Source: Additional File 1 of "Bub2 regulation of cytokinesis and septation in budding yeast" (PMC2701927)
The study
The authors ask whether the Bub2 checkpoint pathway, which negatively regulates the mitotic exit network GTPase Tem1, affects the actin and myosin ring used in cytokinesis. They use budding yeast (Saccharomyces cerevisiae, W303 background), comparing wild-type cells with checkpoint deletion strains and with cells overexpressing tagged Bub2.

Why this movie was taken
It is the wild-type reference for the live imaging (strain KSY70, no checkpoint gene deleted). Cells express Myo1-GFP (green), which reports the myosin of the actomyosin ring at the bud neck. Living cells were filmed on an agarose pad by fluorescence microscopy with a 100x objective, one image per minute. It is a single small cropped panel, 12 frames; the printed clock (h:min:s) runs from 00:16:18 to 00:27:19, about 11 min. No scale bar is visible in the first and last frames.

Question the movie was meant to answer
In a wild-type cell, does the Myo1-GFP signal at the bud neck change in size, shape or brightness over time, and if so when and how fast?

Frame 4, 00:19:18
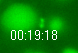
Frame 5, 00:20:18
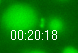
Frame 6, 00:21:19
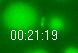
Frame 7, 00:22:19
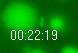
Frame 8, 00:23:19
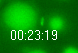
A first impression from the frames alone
The ring thins along the mother-bud axis and loses Myo1 before it closes, giving two separated phases of myosin loss. Seen: the band with thick, knob-like ends in frames 1-4 becomes a thin streak by frame 6 while spanning almost the same neck width. Its signal falls to about two thirds (estimate from the notes), holds in frames 6-8, and falls again only as the band shortens. Simple contraction would shorten the band first, and steady bleaching would not pause. Inference: the neck may hold two Myo1 pools. A broad pool, perhaps bound to septins through Bni5, would be released before closure, leaving a compact contractile ring. The thinning could then serve as an earlier marker of mitotic exit than diameter, which matters for judging Bub2 mutants. The main rival is a small rotation: the slant changes in the same frame, and a hoop turning edge-on would look thinner. Rotation alone should not lower summed signal, unless part of the ring left focus.

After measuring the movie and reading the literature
Yeast myosin band thins as the neck closes
In the one normal yeast cell filmed, the myosin band at the neck becomes thinner while it is already starting to shorten; in only one of four rings, from a strain overproducing Bub2, does thinning with loss of myosin signal clearly come before shortening.

What could not be tested comes first. These movies have no septin, Bni5 or spindle marker, probably a single focal plane, and one wild-type cell. They cannot show two myosin pools. They can show whether the band thins, and whether signal falls before the ring shortens.

Myosin-II (Myo1) sits at the yeast bud neck, first tethered to septins by Bni5, later held by Iqg1 in the closing ring. In the wild-type cell the band's axial width falls from 4.2 to 2.7 pixels by frame 6, beyond fit error. But the band is already 15-22% shorter by then, and the authors themselves place the start of contraction at frame 2. Signal loss between frames 4 and 6 is 42-53% by four background methods and nil by a fifth; the field also shifts at that step. In wild type, therefore, thinning is real, separation from shortening is not shown, and the loss and plateau are insecure.

Of three further rings, one is clear. In a Bub2-overexpressing cell, length stays at 12.1-11.8 pixels for five frames while width falls from 4.7 to 3.0 and signal by 50-61%, by two methods; most shortening follows. A neighbouring ring in the same frames keeps its signal per length while closing, which excludes bleaching or lamp drift as the cause, but it also fails to show the loss itself. It may already have been compact at the first frame. The bub2-deletion ring shows the loss in one interval only and later widens again. Even in the clear ring, signal per length keeps falling during closure, so the phases are not sharply divided.

Simulated tilt or defocus removes under 10% of the signal and does not reproduce the narrowing of the band's ends; a narrowing collar does. I read this as collar-to-ring compaction, with early myosin loss in at least one of four rings. Bni5-bound myosin being released is an inference that fits Bni5's departure and the 35% Myo1 deficit without it, but one pool compacting and disassembling fits equally well, and the 61% loss exceeds 35%.

Figure 2 shows the wild-type thinning without comment, while the text claims no loss of intensity. Constant Myo1 density during contraction is stated elsewhere. Two-step targeting is known; only the thinning time course was not found, and key papers were closed or unopened. The next test is z-summed Myo1 with septin and Bni5 markers in many wild-type cells.

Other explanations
1. One Myo1 population compacting and disassembling continuously. For: ring a's signal per length keeps falling after frame 5; WT thinning and shortening overlap. Against: fast early drop in ring a. Not distinguishable from two pools here; about 45%.
2. Hoop turning edge-on (reader's main rival). For: WT slant -4 to -9 deg; field shift at frames 5-6; a simulated 30 deg tilt has ends 3.6 px, like early WT. Against: that tilt makes the middle 8.1 px (WT observed about 4) and keeps 95% of signal. Ring a's fixed in-plane angle does not by itself exclude out-of-plane tilt; its signal loss does. About 7% as whole cause.
3. Focus change. For: bud sharpens and mother softens in WT; probably single plane. Against: simulated defocus widens the ends and removes under 10%. About 15% as a major part of the WT signal step.
4. Optics of a shrinking hoop (top and bottom entering focus). For: explains narrowing of the middle, probably most of ring b. Against: does not predict ring a's loss at constant length. Partial contributor.
5. Bleaching or display scaling. Against: WT mother steady, S3 reference cell within 2% over frames 1-5, ring b flat. Saturation at 255 touches frame 1 in ring a and bub2-delta but would hide loss, not create it. Below 3%.
6. Background error under a weak ring beside a bright cell. For: checks disagree in WT. Real possibility for the size of the WT loss; not for ring a, which is on a dark background.

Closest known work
NEAREST OPENED: PMC12591035 (Bni5, JCB 2025; passages). Same: Myo1 held first by Bni5/septins, then Iqg1; Bni5 starts leaving 10 min before septin splitting and is gone by its end; peak Myo1 -35% without Bni5. Differs: passages read give no axial width and no Myo1 loss step before diameter falls. Left as possibly new: only the axial-thinning and signal time course, from 1 WT cell and 1 clear overexpression ring.
PMC6193047 (opened). Same: Myo1-GFP sum-projected z-stacks; compact Myo1 ring between split septins; splitting 4-5 min before constriction. Differs: states Myo1 density is constant during contraction; no width. Its Fig 1b intensity curve could not be viewed and may already contain an early decline.
PMC8656427 (opened). Same: EM places myosin filaments in the middle zone of the hourglass before splitting. Differs: static.
PMC7710916 (opened). Same: biphasic targeting. Differs: no thinning time course in passages read.
PMC4884668, PMC11433133, PMC13730366, PMC8888506, PMC11035697, PMC13557712, PMC6545438 (passages): background, none describing axial thinning in passages read.
PMC3010076 (Fang 2010): not available. Wloka 2013, Ong 2014, Chen 2020: not opened.

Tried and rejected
Strip sums with flanking background in WT: biased by the mother-cell halo, negative late values. Masked backgrounds with injected bars: recovery 90-100%, but blank-position offsets from about -900 to +1860 and disagreement on WT loss (0% to -53% over frames 4-6), so no WT figure is claimed. Fits after ring disappearance (WT 12, bub2-delta 6, ring a 11, ring b 7-11) ignored. Rotation, defocus, bleaching and display scaling rejected as whole explanations. 'Thinning entirely before shortening' and 'a pause in frames 6-8' rejected or unproven in WT. Two-pool mechanism: not testable here. Ten literature searches found no report of axial Myo1 thinning before closure; that is weak evidence of absence, as several key papers were closed or unopened. The call budget was spent, so no further test could be added at revision.

